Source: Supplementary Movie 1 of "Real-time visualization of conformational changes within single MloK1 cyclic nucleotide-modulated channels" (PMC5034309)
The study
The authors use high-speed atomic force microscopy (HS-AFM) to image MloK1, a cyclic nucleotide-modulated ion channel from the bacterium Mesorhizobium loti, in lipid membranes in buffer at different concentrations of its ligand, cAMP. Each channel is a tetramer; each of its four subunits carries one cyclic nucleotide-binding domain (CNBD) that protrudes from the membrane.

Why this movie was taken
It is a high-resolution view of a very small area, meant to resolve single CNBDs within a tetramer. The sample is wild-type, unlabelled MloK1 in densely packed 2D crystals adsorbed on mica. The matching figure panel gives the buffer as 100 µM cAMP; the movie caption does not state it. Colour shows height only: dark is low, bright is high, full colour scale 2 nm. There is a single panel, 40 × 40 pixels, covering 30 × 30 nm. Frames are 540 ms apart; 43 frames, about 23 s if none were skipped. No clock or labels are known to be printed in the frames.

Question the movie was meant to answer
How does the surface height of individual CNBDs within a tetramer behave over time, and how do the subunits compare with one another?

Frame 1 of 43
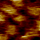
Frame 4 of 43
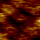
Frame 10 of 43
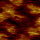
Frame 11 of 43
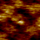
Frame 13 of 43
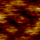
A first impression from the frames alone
The raised units may form two interleaved sublattices with different dynamics, so not every unit need show its CNBD face. Seen: the units form a rough checkerboard. By eye on the sheets, nearest neighbours are roughly 9-10 nm apart where packing is tightest, and alternate units about 13-15 nm apart. The strongest multi-line tall events fall mostly on one set (centre repeatedly; left-edge in frames 8-9; right-edge in frames 40-43). Several of the brightest features on the other set are thin streaks (frames 21, 31, 39), and its members often look like broad, steadier blocks. Established knowledge, from memory and not in the background: MloK1 2D crystals used for electron microscopy were described with neighbouring tetramers in alternating orientation. Inference: if that holds here, half the units could expose their extracellular face, which has no CNBD. The notes' comparisons between neighbours would then partly compare two different protein surfaces. The lattice is distorted and the frame holds few units, so this is a hypothesis.

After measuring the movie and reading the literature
Two kinds of channel? One noisy channel instead
The checkerboard of channels is an ordinary square lattice; one especially active channel at the centre accounts for most of the apparent difference between its two halves, and in larger scans the two halves look and fluctuate alike.

The direct test, a fourfold CNBD ring on each unit, could not be met: no movie here resolves the ring in averages. What follows is indirect.

MloK1 crystals contain channels of both orientations, so it is reasonable to ask whether raised neighbours in this 30 nm view show two different faces. The checkerboard exists, with neighbours 9.5-11.6 nm apart and alternate units 14.3-15.6 nm apart, but any square lattice divides into two such sets. The dynamic contrast comes mainly from 1 of 10 tetramers: the centre has a coefficient of variation of 0.55, all nine others 0.17-0.25. Label permutation finds no difference in mean, SD or maximum. Without the centre one of eight statistics is marginal (CV, p=0.048, uncorrected), and the five remaining units of that set are all cropped by a border.

The larger scans test it better. In 4 of 4 indexable panels from two movies (51-78 units each), alternate units have the same mean height and temporal SD and the same averaged outline. Added differences of 20% in SD or in height were detected in every panel and direction; 10% differences were often missed. Strong blinkers occurred on both sets, though few outside one panel.

Area per raised unit here is 109 nm2, and the Fig. 2d scale bar confirms the 30 nm field. Lattice cells from a check, at the pixel area implied by Fig. 3, give about 111-112 nm2 in two 100 µM panels, but about 129 and 146 nm2 in the other two, so density agrees only in part. The averaged gap has no second bump.

The source states head-to-tail packing with inverted CNBDs against the mica, and cryo-EM gives P42(1)2 symmetry. The economical reading is that the raised units are one class, probably CNBD-up tetramers as in Fig. 1d, with inverted channels in the gaps. Both the face and the placement are inferred.

Against this: in 30 nm windows of the three 100 µM panels, none was as asymmetric as this movie and no unit as extreme as its centre, whereas 24% of low-cAMP windows were as asymmetric. Sampling differs, but the central blinker is strong for its condition. A subtle offset like that in SthK, 0.3 nm plus rotation, is not fully excluded.

The packing premise is right and in print; applying it to the visible units is not supported. Nothing positive is left as new.

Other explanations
1. Visible neighbours alternate CNBD face and extracellular face, about 5%. For: head-to-tail packing is real. Against: no 20% alternation in height or SD, identical averaged shape. Untested: ring per unit.
2. Two sublattices, all CNBD-up with a small height or rotation offset, as in SthK, about 7%. For: precedent in a related channel. Against: same nulls, but they miss differences near 10% and cannot see the ring. A 25° rotation control was detected in 4 of 4 panels, but it mainly tests gross outline because the mask includes the gaps.
3. Line noise makes the single-line streaks (frames 21, 31, 39). Likely, judged by eye, and compatible with the best explanation; it does not produce a sublattice.
4. Border cropping inflates SD. Likely contributes to the one marginal p value; not isolated by a separate test.

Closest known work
Nearest: PMC5034309 (source, opened): states head-to-tail packing and scattered blinking. Same premise; it does not say visible units alternate.
PMC6461647 (opened, passages): cryo-EM of MloK1 2D crystals, P42(1)2 with a screw axis, several CNBD conformations. Same kind of crystal; no time-resolved or sublattice comparison; no lattice constant found in passages read.
PMC6162275 (opened, passages): HS-AFM of SthK; up-and-down packing in dense areas, and a 2D-crystal form with two tetramers per 11.6 nm cell, same orientation, differing by about 0.3 nm and in rotation. A real two-sublattice case in a related channel; no such split was found in the panels counted here.
Kowal 2014 and Mari 2011 (MloK1 AFM) were not found in the search and not opened.
Left as new: nothing positive; only the null comparison of the two sets.

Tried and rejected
Duplicate frames and drift: do not explain it. Permutation with and without the centre, and interior only: no robust difference; one marginal CV result. Parity, row and column splits in six panels: no parity effect; one column effect in the 90-min 100 µM panel (mean p=0.008, median p=0.005, SD p=0.025; many tests, field has disordered rows), not followed up. Second bump in averaged gaps: none; the four surrounded gaps in this movie are uniform (34-45 colour units). Ring per sublattice: not resolved, centre higher than its surround in all eight averages. Correction: an earlier low-magnification reading of the Fig. 2d scale bar (about 26 nm) was wrong; the enlarged panel gives about 30 nm.

